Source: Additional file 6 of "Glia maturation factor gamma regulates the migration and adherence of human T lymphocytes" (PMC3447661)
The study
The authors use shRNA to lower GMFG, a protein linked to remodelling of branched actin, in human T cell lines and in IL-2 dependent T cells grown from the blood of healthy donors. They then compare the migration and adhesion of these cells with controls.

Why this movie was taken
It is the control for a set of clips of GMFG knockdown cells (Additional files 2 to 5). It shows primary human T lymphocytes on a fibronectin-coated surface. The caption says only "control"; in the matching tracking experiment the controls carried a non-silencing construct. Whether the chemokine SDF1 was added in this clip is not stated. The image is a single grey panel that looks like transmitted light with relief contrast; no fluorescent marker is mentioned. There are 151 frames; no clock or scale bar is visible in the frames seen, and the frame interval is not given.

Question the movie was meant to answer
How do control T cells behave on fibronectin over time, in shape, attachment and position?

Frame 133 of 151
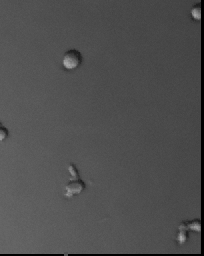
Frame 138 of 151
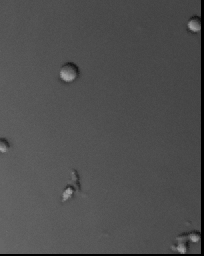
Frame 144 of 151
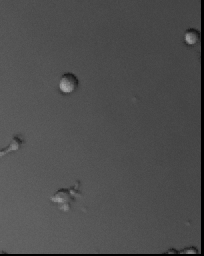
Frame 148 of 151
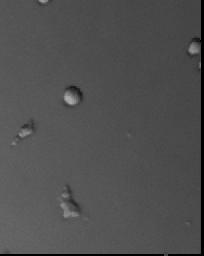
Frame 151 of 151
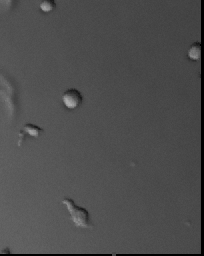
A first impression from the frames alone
Different bodies share nearly the same displacement, so the fixed-speck argument against substrate or stage movement needs a second look. Between 138 and 151 the larger central sphere, the smaller corner sphere and the middle cell's tail tip each advance about 1.4 central-sphere diameters by eye. From 133 to 138 the spheres and the lobed, apparently spread edge cell again match, while the middle cell's tail lags. Flow pushing cells of different size and grip would normally move them by different amounts. A moving surface layer or stage would move them together, with faster specks carried in fluid above. The case for flow rests partly on one unmoving speck, which could be dirt in the optical path. Against rigid movement are the pinned knob at 56-82, the lower cell holding still at 114-118 while sphere and specks move on, and the upstream cell. Both processes may operate at different times. This matters because control speeds are the baseline for the knockdown.

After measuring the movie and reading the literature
Fluid drift probably carries control T cells together
In the one control film, four bodies of different size slide down the image by nearly the same amount for six frames, but they do not keep step at other times, so slow fluid flow over a still floor is a better explanation than a moving floor, although flow itself was not tested.

The first reader saw that bodies of different size and grip share nearly the same shift late in this control movie, and asked whether the floor, not the fluid, was moving. The shift is real. Over frames 138-151, 3 of 3 tracked bodies (two spheres and the middle cell) move 26-28 px down the image. Over 133-139, 4 of 6 move 12-13 px; the middle cell moves 5.4 and a slow speck 20.

A rigid translation does not fit the rest. At 126-132 six bodies move between 0.9 and 8.8 px. The two spheres' steps are weakly related (r = 0.32, p = 0.12) and differ by 1.9 px SD, against 0.3 px jitter for the fixed speck. A common translation removes only part of the scatter. One cell climbs the image at 143-149 while both spheres descend.

The fixed speck supports a still floor, with a gap. It creeps about 2.5 px left across the movie with no vertical trend, shows specimen-like relief and disappears under crossing cells, so it is unlikely to be dirt on the camera. But it is hidden for most of frames 115-137, which covers most of the closest match. It is at the same height before and after, and stays still through 138-151, when the spheres move 27 px. A second anchor, one cell's rear knob, stays in place at 56-82 while the neighbour moves about 5 px/frame at 79-82.

Flow has some direct support: one blurred cell slows from 11-18 to about 1.5 px/frame as it comes into focus, and 4 of 4 linked specks travel down at 2.1-13.8 px/frame. Against it, spheres of different size move almost equally, a small speck moves at cell speed for 59 frames, and the corner sphere and edge cell correlate at 0.88. The shared component (p = 0.006) fits an unsteady current or a moving layer equally well. A patchy surface layer above the glass cannot be excluded by the speck.

No bead or flow-free control exists, so fluid as driver, and its cause, are inferred. Bystanders in 3 of 3 testable knockdown movies moved at most 4 px, but there is only one control clip. The paper's text, as searched, does not mention flow or drift, and Figure 3A shows control tracks in all directions.

The observation is confirmed; the moving-stage idea is disfavoured; a moving layer stays possible. The caution about speeds applies to this clip only. It is most likely an ordinary experimental artefact of low biological interest.

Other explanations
1. Stage or whole-specimen movement (about 5%). For: 4 of 6 bodies match at 133-139 with the speck hidden for most of it; corner-edge correlation 0.88. Against: speck still in y over 138-151; knob pinned at 56-82; unequal shifts at 126-132; one cell going up. It would need the speck to be dirt in the optics that shows relief and creeps. A small stage or thermal drift of about 0.02 px/frame fits the speck's creep and is about 100 times too small for the cell motion.
2. A moving surface layer, possibly patchy or intermittent (about 10%). For: near-equal speeds of different-sized bodies and of the slow speck; a speck stuck to glass below the layer would stay still, so the speck does not exclude it. Against: unequal shifts at 126-132, pinned knob, faster motion of one defocused cell and of specks, one cell going up.
3. Coincidence of independent crawling (about 5%). Against: 7 of 7 tracked bodies (six cells or spheres and one speck) go down on net over their tracks, including round ones. For the middle cell alone, crawling plus drift is likely: it changes shape throughout and moves 5.4 px when four others move 12-13.
4. Downstream-biased crawling under flow: possible for spread cells, not separable here.

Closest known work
Nearest: PMC3118187 (passages read). Its chamber is plugged to prevent flow from evaporation, and air bubbles are said to induce flow. Same: unwanted flow in a static migration assay. Differs: no lymphocytes tracked while carried by it. What is left as new is only the measurement in this particular clip.
PMC8058417 (passages read): beads roll on the chamber bottom under imposed low shear beside crawling T cells. Differs: deliberate flow, ICAM-1/VCAM-1 surfaces.
PMC10651737 (passages read): T cells go upstream on ICAM-1 and downstream on VCAM-1. Differs: controlled flow.
PMC2858025 (passages read): manual-tracking bias; the search for drift, stage and passive returned nothing on drift.
PMC11355451 (abstract only): stage drift in multi-sample microscopy.

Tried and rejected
Edge-clipped centroids were unreliable, so the two main spheres were re-tracked by template. Template tracking of the left sphere became unstable at 133-136, so its 12.3 px rests on a clipped centroid. Automatic linking found only four specks. Camera-pixel dirt was rejected because the speck creeps and is hidden by cells; dirt elsewhere in the optics is not strictly excluded. Pairwise smoothed velocity correlations ranged from -0.39 to 0.88 over short overlaps and decide nothing. Common-translation fit: significant in 126-139, not in 138-151. Literature searches on convection and weakly held cells gave nothing relevant.

